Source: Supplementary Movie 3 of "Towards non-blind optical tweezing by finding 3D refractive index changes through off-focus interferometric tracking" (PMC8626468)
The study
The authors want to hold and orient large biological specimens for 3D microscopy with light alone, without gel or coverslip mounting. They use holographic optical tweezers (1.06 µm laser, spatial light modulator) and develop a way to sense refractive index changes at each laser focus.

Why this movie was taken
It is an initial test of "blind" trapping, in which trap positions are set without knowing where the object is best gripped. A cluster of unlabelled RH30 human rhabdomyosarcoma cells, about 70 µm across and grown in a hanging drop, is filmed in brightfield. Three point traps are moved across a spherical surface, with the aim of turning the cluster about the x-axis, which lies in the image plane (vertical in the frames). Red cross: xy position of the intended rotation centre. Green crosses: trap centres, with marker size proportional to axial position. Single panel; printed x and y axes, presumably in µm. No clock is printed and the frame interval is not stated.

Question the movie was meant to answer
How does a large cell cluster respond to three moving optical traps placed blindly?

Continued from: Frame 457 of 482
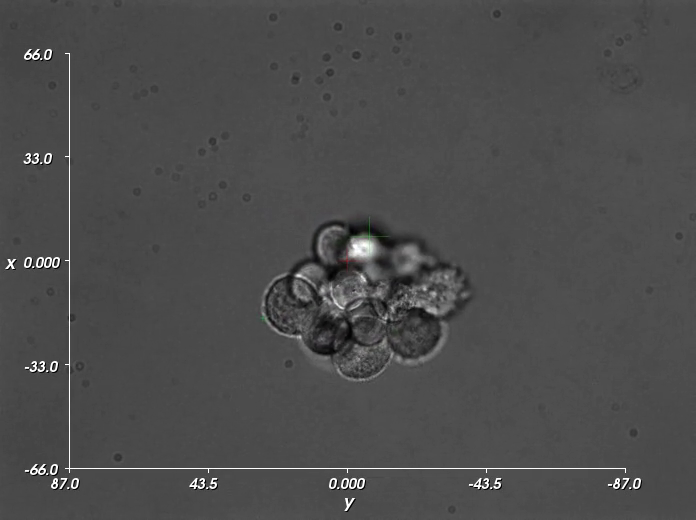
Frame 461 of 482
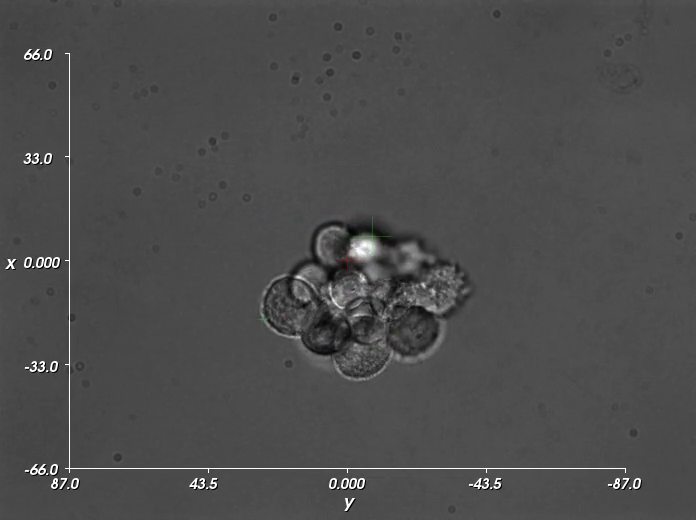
The aggregate creeps at first, then makes a small, quick tilt in the last frame, more a depth adjustment than another large lurch. Most outlines shift by less than about 1 µm, but the overlapping lower central cells change their pattern of crossing rims, the cell below the lobed one rises slightly along the axis, and the lobed cell's granules change appearance. Small lateral shifts with simultaneous changes in focus fit a whole-body tilt; local slippage among the central cells is also possible.

The upper focus advances only about 1 µm, with the bright cell following closely. Meanwhile, the large flank cell edges outward toward the focus at its rim, so a slight regrip there may have released stored strain, though the cause cannot be isolated.

The lobed cell's texture changes with this tilt, favouring pre-existing surface roughness seen at a new level over new blebbing. No contact visibly breaks.

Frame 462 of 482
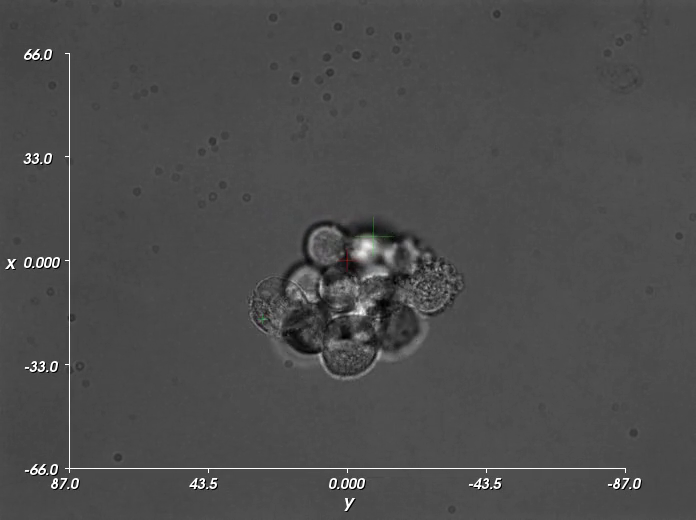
The aggregate lurches within one frame as it is pulled bodily toward the flank focus, so the small tilt I described last time was probably the onset of this slip. The large flank cell jumps about 3 to 4 µm outward while its trap stays still, carrying the focus from its rim into its interior. Its higher refractive index has probably drawn it to a firmer hold.

The lowest cells shift about 4 µm the same way, the top cell about 2 µm, and the bright cell at the upper focus almost none, probably because that focus anchors it. The flanks barely move along the axis, so these unequal shifts fit layers at different depths turning about roughly the intended axis. The flank cell's rim also thins as its granules sharpen.

The lobed cell comes into focus as a round body studded with small projections, possibly blebs or attached debris. The central rims rearrange, so minor slippage there remains possible, but no contact visibly breaks.

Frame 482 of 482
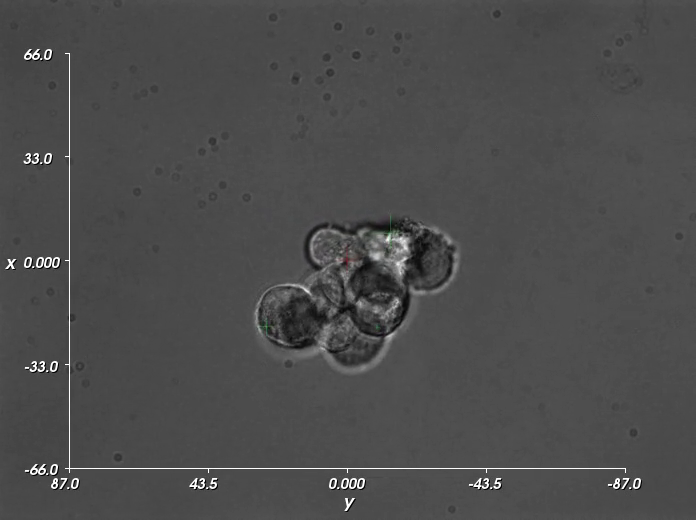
The aggregate keeps turning in depth, but a quick twist about the viewing axis interrupts the smooth turn. Just before it, the cells come back close to their first-frame layout, displaced by a few µm, although the foci still have about 10° of their circuit to run; the cluster is therefore slightly ahead of them. Around mid-interval, the lobed far-flank cell rises about 4 to 5 µm along the axis, while the trapped flank cell drops about 1 µm. Both then nearly stop, although the upper focus keeps advancing. The top cell moves little, so this was probably another regrip that released strain, with the flank focus holding its cell near the outer edge.

The blurred cell below the lobed one slides inward behind the central cells, where the third trap's marker reappears, consistent with continued depth rotation. The lobed cell becomes smoother-rimmed as rough material collects in projection beside the upper focus. A scalloped flank cell and a rough body lay in the same place at the start, so this roughness is probably pre-existing, a fragmenting neighbour or debris, and not produced by the turn.

By the end no contact has visibly broken. Adhesion probably lets three blind foci turn many cells almost as one body, but their changing grip makes that turning jerky and off-axis.

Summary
The RH30 cells stay rounded, probably through cortical tension, while contacts that are probably adhesive join them into a loose aggregate. Their higher refractive index draws them toward the laser foci, and the contacts pass this pull to untouched cells against viscous drag. The aggregate turns in depth by frame 62, when opposite flanks exchange focus, and tilts in the image plane at the same time. It turns smoothly, with only slight jolts, until frame 136. Lurches then interrupt it at frames 137 to 138, 190, 235 to 240, 342 to 344 and 462, with a smaller twist at about 470 to 471. During these the foci barely move while cells slide past or onto them, probably releasing strain or unbalanced optical force. The steady part of the in-plane turn is probably imposed: the three foci trace circles inclined by about 16°, moving up and down the axis as well as across it. Around frame 251 one flank acts as a temporary hinge. Smoother depth turning returns around frames 386 to 438. The foci complete one circuit by frame 482; the cells come closest to their starting layout at about frame 468, then overshoot it. No contact visibly breaks. No clock is shown, so rates are unknown.

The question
The movie answers partly. Three blind foci turn the aggregate through about one revolution, mostly as one body: layers cross in opposite directions and flanks trade focus (frames 62, 136, 386, 413). The turning is jerky, with in-plane twists (138, 190, 239), a sideways slide (342 to 344) and a pull toward one focus (462). Grip changes as cells move relative to the foci; other non-spherical particles in simple traps can also move unstably, depending on their shape and optical properties (PMC5458125). The start layout returns at about 468 with most cells displaced by a few µm. By 482 the far-flank cell, if it is the same one, lies about 16 µm above its starting place, much of it added after 468. Forces, refractive index and depth are not measured, and a focus marker vanishes when it shrinks near one axial level, so the cause of each lurch remains inferred.

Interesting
1. The aggregate nearly recovers its first layout about 14 frames before the foci close their circuit, so it runs roughly 10° ahead of them and then overshoots. Trap forces may pull it to preferred orientations, or contacts may have slipped slightly. I am unsure, because cell identity is inferred. Membrane-labelled 3D imaging before and after a turn, with and without calcium chelation to weaken cadherins, would separate these.

2. Rough material sits on or beside one far-flank cell (frames 457 to 482), and a granular cell shows small projections (413). A similar rough body and a scalloped flank cell are already present in frame 1, so this roughness was probably not caused during the movie. It could be blebs, a dying cell or debris. Annexin V and a viability dye, with an untrapped control, would test this.

3. Some cells contain dark, vacuole-like inclusions (136, 251) that could be lipid droplets or vacuoles and might alter local optical grip. Their presence is fairly clear, but their nature and effect on grip are speculative. Lipid and lysosome dyes, combined with refractive-index tomography and single-trap force measurements, would test both ideas.

